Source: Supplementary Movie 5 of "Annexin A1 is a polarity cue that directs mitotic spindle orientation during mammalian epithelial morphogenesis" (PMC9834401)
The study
The authors use cultured human mammary epithelial cells (MCF-10A, a non-transformed line) and mouse mammary cells in 3D culture. They deplete the membrane-associated protein ANXA1 with small RNAs and examine cell division, including the mitotic spindle and proteins at the cell cortex.

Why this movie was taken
It is the control for live imaging of ANXA1-depleted cells. MCF-10A cells were transfected with a non-targeting control siRNA (si-Control) for 72 h. Microtubules are labelled with SiR-tubulin (green) and DNA with Hoechst 33342 (magenta). Single panel; each frame is a maximum intensity projection of 30 planes 0.6 µm apart, taken on a DeltaVision widefield-type microscope at 37 °C and deconvolved. One frame every 2.5 min; the printed clock runs from 0.0 to 55.0 min over 23 frames. Scale bar 5 µm.

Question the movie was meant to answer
How do the microtubules and the DNA change in shape, position and orientation over time in a control cell, and what is the timing?

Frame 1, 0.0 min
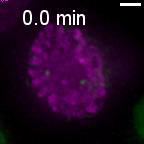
This MCF-10A cell appears to be in prophase, preparing to build a spindle while its DNA still fills a nucleus-shaped territory about 18 by 22 µm. Hoechst shows the chromatin gathered into coarse clumps, many along the nuclear rim, as expected when condensing chromosomes remain attached to the envelope. SiR-tubulin marks two small foci roughly 9 µm apart in projection, most likely the duplicated centrosomes, already separated and nucleating short microtubules. Because 30 planes are collapsed, they probably lie on the nuclear surface rather than inside it. The envelope is unlabelled, so its integrity is inferred from the smooth DNA outline.

In dividing epithelial cells generally, motors such as kinesin-5 and dynein push and pull centrosomes apart; after envelope breakdown, microtubules capture kinetochores and align chromosomes on a metaphase plate. Astral microtubules reach the cortex, where LGN–NuMA–dynein complexes pull on them to centre and orient the spindle, setting the division axis. Anaphase then separates the chromatids.

The ANXA1 study asks whether this membrane-associated protein supports that cortical control. This cell received non-targeting siRNA, so it supplies the baseline: how quickly the spindle forms, how the plate aligns and how steadily the axis holds.

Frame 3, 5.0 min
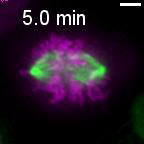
The cell has entered prometaphase and built a bipolar spindle within 5 min. The nuclear envelope probably broke down by 2.5 min, when the smooth DNA outline gave way to separate protruding chromosomes and SiR-tubulin signal spread through the former nuclear territory. The two foci brightened steeply, which supports reading them as centrosomes, now nucleating far more microtubules.

The poles moved apart from about 9 to 12 to 16 µm in projection, roughly 1.4–1.5 µm/min, while their axis turned by about 15°. Kinesin-5 sliding antiparallel microtubules probably drives much of this, with dynein pulling also possible; tilt out of the plane could account for part of either change.

The chromosomes now flank the spindle rather than forming a plate, with microtubule bundles between them. In other cells they form a similar ring, the prometaphase rosette, in which kinetochores first attach to the sides of microtubules (PMC5832872). A small DNA mass lies beyond one pole, probably a chromosome still to congress.

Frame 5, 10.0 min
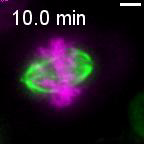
The cell is in late prometaphase, congressing its chromosomes onto a plate between poles that have stopped separating. At 7.5 min the DNA was still in loose masses flanking the spindle; by 10 min most of it forms a band about 16 µm long, roughly perpendicular to the pole axis. The small mass beyond one pole is no longer seen and has probably joined the others. At least two masses still lag on one side of the plate, so alignment is incomplete. CENP-E and chromokinesins probably drive the congression as kinetochores become attached to both poles.

SiR-tubulin now marks thick curved bundles reaching from poles to plate, probably including maturing kinetochore fibres. Spindle length stays near 16–18 µm, suggesting outward and inward forces have balanced. The axis turned about 15° by 7.5 min, then changed little, while the spindle shifted 2–3 µm toward one pole. A dim Hoechst haze outlines the cell body, which hardly moved along, so the spindle now sits about 3 µm off the cell's centre. Cortical dynein pulling could explain both movements, but the movie has no marker for it.

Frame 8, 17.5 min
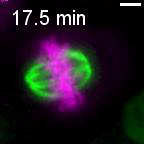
The cell has completed most of its congression and reached metaphase, some 10–15 min after probable envelope breakdown. The lagging chromosomes seen at 10 min joined the main mass by 12.5–15 min, leaving a plate about 16–17 µm long with none clearly stranded. SiR-tubulin shows fibres fanning from both poles into this plate, consistent with kinetochore fibres pulling sister chromatids in opposite directions.

The spindle holds a length of about 15–16 µm, so its outward and inward forces remain nearly balanced, but its orientation is not fixed. The pole axis turned about 10° by 15 min, then back by about as much by 17.5 min. The plate turned roughly 15° in one direction over the same time and ends close to perpendicular to the axis. Uneven cortical dynein pulling could rock the spindle; blunt poles and tilt in depth make single angles uncertain. The spindle also stays about 3 µm off the cell's centre, with much more cytoplasm beyond one pole than the other.

No chromatid separation is visible. The spindle checkpoint may still be delaying anaphase until every kinetochore is properly attached, but the movie carries no reporter for it.

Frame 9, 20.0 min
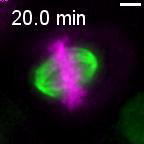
The cell remains in metaphase, drawing in its outline while its spindle turns further. The dim Hoechst haze shows the cell margin beside the nearer pole retracting by about 2 µm. The cell's midpoint and the spindle with its plate all move about 1.5–2 µm the same way, so this shift is probably movement of the cell body, likely late mitotic rounding, rather than the spindle being pulled through the cytoplasm. The neighbouring cell does not follow, which argues against stage drift. The spindle remains about 3.5 µm off centre, one pole within roughly 2 µm of the margin and the other about 9 µm from it.

The pole axis turns roughly 10° farther from its 15 min direction while the plate turns slightly the other way, so the plate now lies about 10° off perpendicular. Unequal cortical dynein pulling on astral microtubules is a plausible cause. The DNA band narrows only slightly, from just over to just under 5 µm, too little to show real compaction.

Pole spacing stays near 15 µm, and SiR-tubulin still marks fibres converging on both sides of one undivided DNA mass. Anaphase has therefore not visibly begun, about 17.5 min or slightly longer after probable envelope breakdown.

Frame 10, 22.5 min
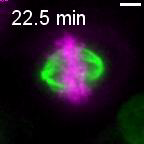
The cell is still in metaphase and has begun to move its spindle toward the cell centre. Spindle and DNA shift together by about 1.5 µm toward the farther margin while the cell's own outline, seen as dim Hoechst haze, hardly moves. The spindle's offset therefore falls from about 3.5 to 2 µm. Unequal cortical dynein pulling could do this: in other human cells, recruiting NuMA to one patch of cortex is enough to pull the spindle (PMC6037482). Weaker pulling near the closer pole would work too, and this movie cannot separate them.

The pole axis turns back by 10–15° in projection, but the plate turns only about 5°, so it now lies nearly perpendicular to the axis. SiR-tubulin converges more sharply on one pole, with distinct bundles running to the plate. Better pole focusing by NuMA and dynein is possible, as is a change in viewing angle. Pole spacing remains about 14–15 µm, so the spindle moves without lengthening.

The DNA band is still about 5 µm broad. No clear gap divides it, so anaphase is not visible about 20 min or slightly longer after probable envelope breakdown.

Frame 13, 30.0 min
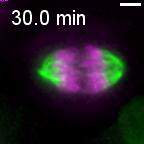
The cell has entered anaphase after centring its spindle. By 27.5 min the spindle had moved another 1.5 µm and sat within about 0.3 µm of the centre of the cell outline. The plate still read as one mass then, though slightly shorter and broader, so chromatids may already have begun to part. By 30 min Hoechst shows two sets with centres about 6.5 µm apart, 25–30 min after probable envelope breakdown. The abrupt, fairly synchronous split fits checkpoint release, with APC/C activating separase to cut cohesin.

Pole spacing was near 14 µm at 25 min, then rose to about 16 and 20 µm. In the last step one pole moved outward about 2.5–3 µm and the other about 1.5 µm, within a cell that stayed in place. Pole-to-chromatid distance shortened by about 1–1.5 µm per side, so spindle elongation (anaphase B) probably supplies over half the separation, through microtubule sliding and cortical dynein pulling, unless tilt changed. Kinetochore-fibre shortening adds the rest.

The DNA now spans about 11 rather than 14–15 µm across the axis, as chromatids converge poleward. Faint DNA between the sets is probably trailing arms; no isolated laggard is visible. The axis has varied by only 5–10°, less than earlier rocking.

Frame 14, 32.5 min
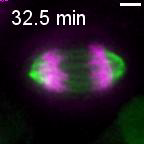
The cell is in mid-to-late anaphase, pulling its chromatid sets fully apart and leaving a central spindle between them. Hoechst shows the set centres moving from about 6.5 to 12 µm apart, roughly 2 µm/min. Pole spacing rises only from about 20 to 22 µm, while pole-to-chromatid distance shortens by about 1.5 µm per side. Kinetochore-fibre shortening (anaphase A) therefore now supplies about half the separation, more than in the previous interval.

One pole moves outward about 2 µm and the other barely moves, so the spindle's midpoint shifts about 1 µm while the neighbouring cell stays put. The cell outline, seen as dim Hoechst haze, extends about 3 µm beyond that same pole and under 1 µm beyond the other. The cell is therefore lengthening mostly at one end, and the spindle keeps its place near the middle. Cortical pulling on one side and one-sided cell expansion could each contribute. The axis turns only a few degrees.

The interzone has lost its trailing DNA, with no laggard or bridge visible, and SiR-tubulin marks faint parallel fibres there. These are probably antiparallel microtubules being bundled by PRC1 and KIF4A. They still span about 10 µm across the axis, so no furrow has visibly squeezed them.

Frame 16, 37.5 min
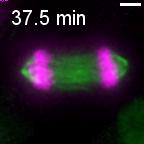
The cell is in late anaphase, now separating its chromatids mainly by lengthening the spindle while shifting SiR-tubulin from the poles into the interzone. The set centres move from about 12 to 16 µm apart, slowing from roughly 1.0 to 0.7 µm/min. Pole spacing rises steadily from about 22 to 24–25 µm, whereas pole-to-chromatid distance shortens only about 0.6 µm per side, then hardly at all, so anaphase A is nearly finished.

The interzone gains microtubule signal, densest near its middle by 37.5 min, as polar arrays dim. This fits falling Cdk1 activity, which lets PRC1 and KIF4A bundle antiparallel overlaps. The array narrows from about 10 to 8 µm. The dim Hoechst haze outlining the cell body shows no waist at 35 min, and at 37.5 min a shallow one, about 17 µm at the equator against 18–19 µm beside each set. The cleavage furrow is therefore probably just starting, 7.5–10 min after anaphase onset, and bundling alone could explain the first narrowing.

Hoechst bands become thinner and brighter, probably through late-anaphase chromatin compaction. One pole again advances further, about 2 versus 1 µm, yet the axis holds within a few degrees.

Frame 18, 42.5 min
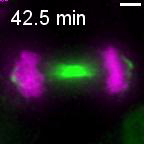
The cell has entered telophase and is constricting its middle, gathering the central spindle into a tight bundle. The dim Hoechst haze outlining the cell body shows the waist deepening from both sides, its width falling from about 17 to 14.5 to 11 µm, and out-of-focus haze probably makes the true waist narrower. SiR-tubulin in the interzone narrows with it, from about 8 to 5 to 3 µm, and brightens strongly, while the polar arrays fade to thin remnants. A RhoA-driven actomyosin furrow probably does this, clear by 40 min, about 10–12.5 min after anaphase onset; PRC1/KIF4A bundling could contribute to the tightening. Total interzone signal rises far less than its peak, though the bundle is saturated, so compression may explain much of the brightening and extra polymerisation is not proven.

Chromatid-set centres separate steadily from about 16 to 20 µm and the poles from about 24 to 28 µm, so pole-to-chromatid distance changes little: anaphase A has essentially ended, and spindle elongation or daughter-cell separation now does the work. The axis changes by only a few degrees, and the bundle lies midway between the sets, predicting evenly sized daughters.

The Hoechst masses dim and widen, especially one, possibly through early decondensation, though tilt or bleaching could contribute.

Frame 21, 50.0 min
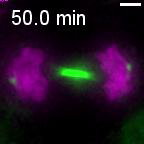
The cell is in late telophase, compacting its central spindle into a probable midbody bridge while the daughter nuclei re-form. The SiR-tubulin bundle thins from about 3 to just over 2 µm at a nearly constant length of 7–8 µm, consistent with furrow ingression nearing completion. The bundle remains unbroken, so the movie shows no abscission 20–22.5 min after anaphase onset; in other human cells, ESCRT-III cuts the bridge much later.

Spindle elongation has essentially stopped: the poles stay near 28 µm apart and the chromatin masses near 20–21 µm. The pole axis holds within a few degrees, but the bundle tilts about 8°, perhaps through uneven furrowing or daughter-cell movement. Polar microtubules shrink to small foci, probably at the centrosomes.

Both Hoechst masses dim and swell, from about 5–6 to 7–8 µm and 4 to 6 µm thick. Each keeps its total Hoechst signal to within about 10% while its area grows by roughly half or more, so the dimming mostly reflects spreading DNA rather than bleaching. Decondensation is the likely cause, probably as nuclear envelopes reassemble and import resumes, with one daughter slightly ahead.

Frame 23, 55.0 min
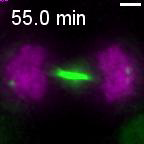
The cell ends the movie in late telophase, with its daughters still joined by a probable midbody bridge while their nuclei keep re-forming. The pole foci stay about 28 µm apart and the chromatin masses about 20–21 µm, so the daughters have stopped separating. The SiR-tubulin bundle is about 2 µm thick and unbroken, so its earlier rapid narrowing has slowed. Its tilt rises by about 3° and then returns, suggesting a flexible tether tugged by small daughter movements.

The daughter whose chromatin was thinner now swells to about 7–8 µm and its chevron fills in, growing by about a quarter in area while its sister grows by about a tenth, so the slower nucleus is catching up. Its centrosomal focus now overlaps the DNA, probably because the nucleus expanded beneath it.

This control cell's baseline is anaphase 25–30 min after probable envelope breakdown, a clear furrow about 10–12.5 min after anaphase onset, and no visible abscission by the last frame. Its metaphase axis varied over about 20°, then steadied in anaphase, and its spindle moved from about 3.5 µm off centre to the middle of the cell before the chromatids parted.

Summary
This control MCF-10A cell completed a bipolar division, coupling microtubule forces to chromosome movement. In prophase (0 min), condensing chromatin filled the nuclear territory beside two probable centrosomes. The envelope probably broke down by 2.5 min, and a bipolar spindle stood by 5 min. Chromosomes congressed into a plate by 12.5–15 min, held between poles about 14–16 µm apart, presumably by balanced kinetochore and motor forces.

During metaphase the spindle axis varied over about 20°. The spindle sat about 3 µm off the cell's centre until 20 min, then moved to the middle by 27.5 min, possibly through uneven cortical dynein pulling. Chromatids separated between 27.5 and 30 min, first somewhat more by spindle elongation, with kinetochore-fibre shortening supplying about half at 30–32.5 min and little after 35 min. Microtubule signal then moved from the poles into the central spindle. A waist began at about 37.5 min and deepened by 42.5 min, and the central spindle narrowed with it. By 50–55 min, the chromatin masses had swollen as nuclei probably re-formed, while an unbroken microtubule bundle still joined the daughters.

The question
The movie answers this clearly for the main shape changes and their order in one cell, to within 2.5 min per event. Microtubules went from two foci (0 min) to a bipolar spindle (5 min), a central spindle (32.5–37.5 min) and a thin bridge (42.5–55 min). DNA went from a nucleus to a plate (12.5–15 min), two sets (30 min) and swelling masses (50–55 min). Anaphase began 25–30 min after probable envelope breakdown.

Orientation is answered partly: the projected axis varied over about 20° in metaphase, then by only a few degrees, but depth tilt is lost. Position is answered through the dim Hoechst haze that outlines the cell body. Envelope breakdown is inferred, abscission was not seen, and one cell cannot show normal variability.

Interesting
First, the spindle was centred before anaphase, its offset falling from about 3.5 to near 0 µm between 20 and 27.5 min while the cell outline stayed nearly still. One-sided cortical pulling, or release near the closer pole, could do this. Confidence is good for the movement and low for the cause. Imaging cortical LGN, NuMA and dynein with a membrane marker in the same cell would test it.

Second, the axis steadies as anaphase begins. Stronger cortical pulling, or simply a longer spindle in an elongating cell, could hold it. Confidence is moderate, since blunt metaphase poles make angles noisy. Three-dimensional tracking plus acute dynein inhibition in anaphase would separate these.

Third, the poles differ: from 22.5 min one is about 3 µm wide just behind its tip and the other about 5 µm, a difference still present at 37.5 min. Unequal NuMA–dynein focusing or centrosome age could explain it, or tilt. I am moderately sure of the shape and unsure of the cause; NuMA and centriole-age markers in unprojected stacks would test it.

Fourth, one daughter's chromatin swells first, and its sister has nearly caught up by 55 min. Unequal envelope assembly or nuclear import could explain this; confidence is low because viewing angle matters. Tagged lamin and an import reporter across many divisions would test it.

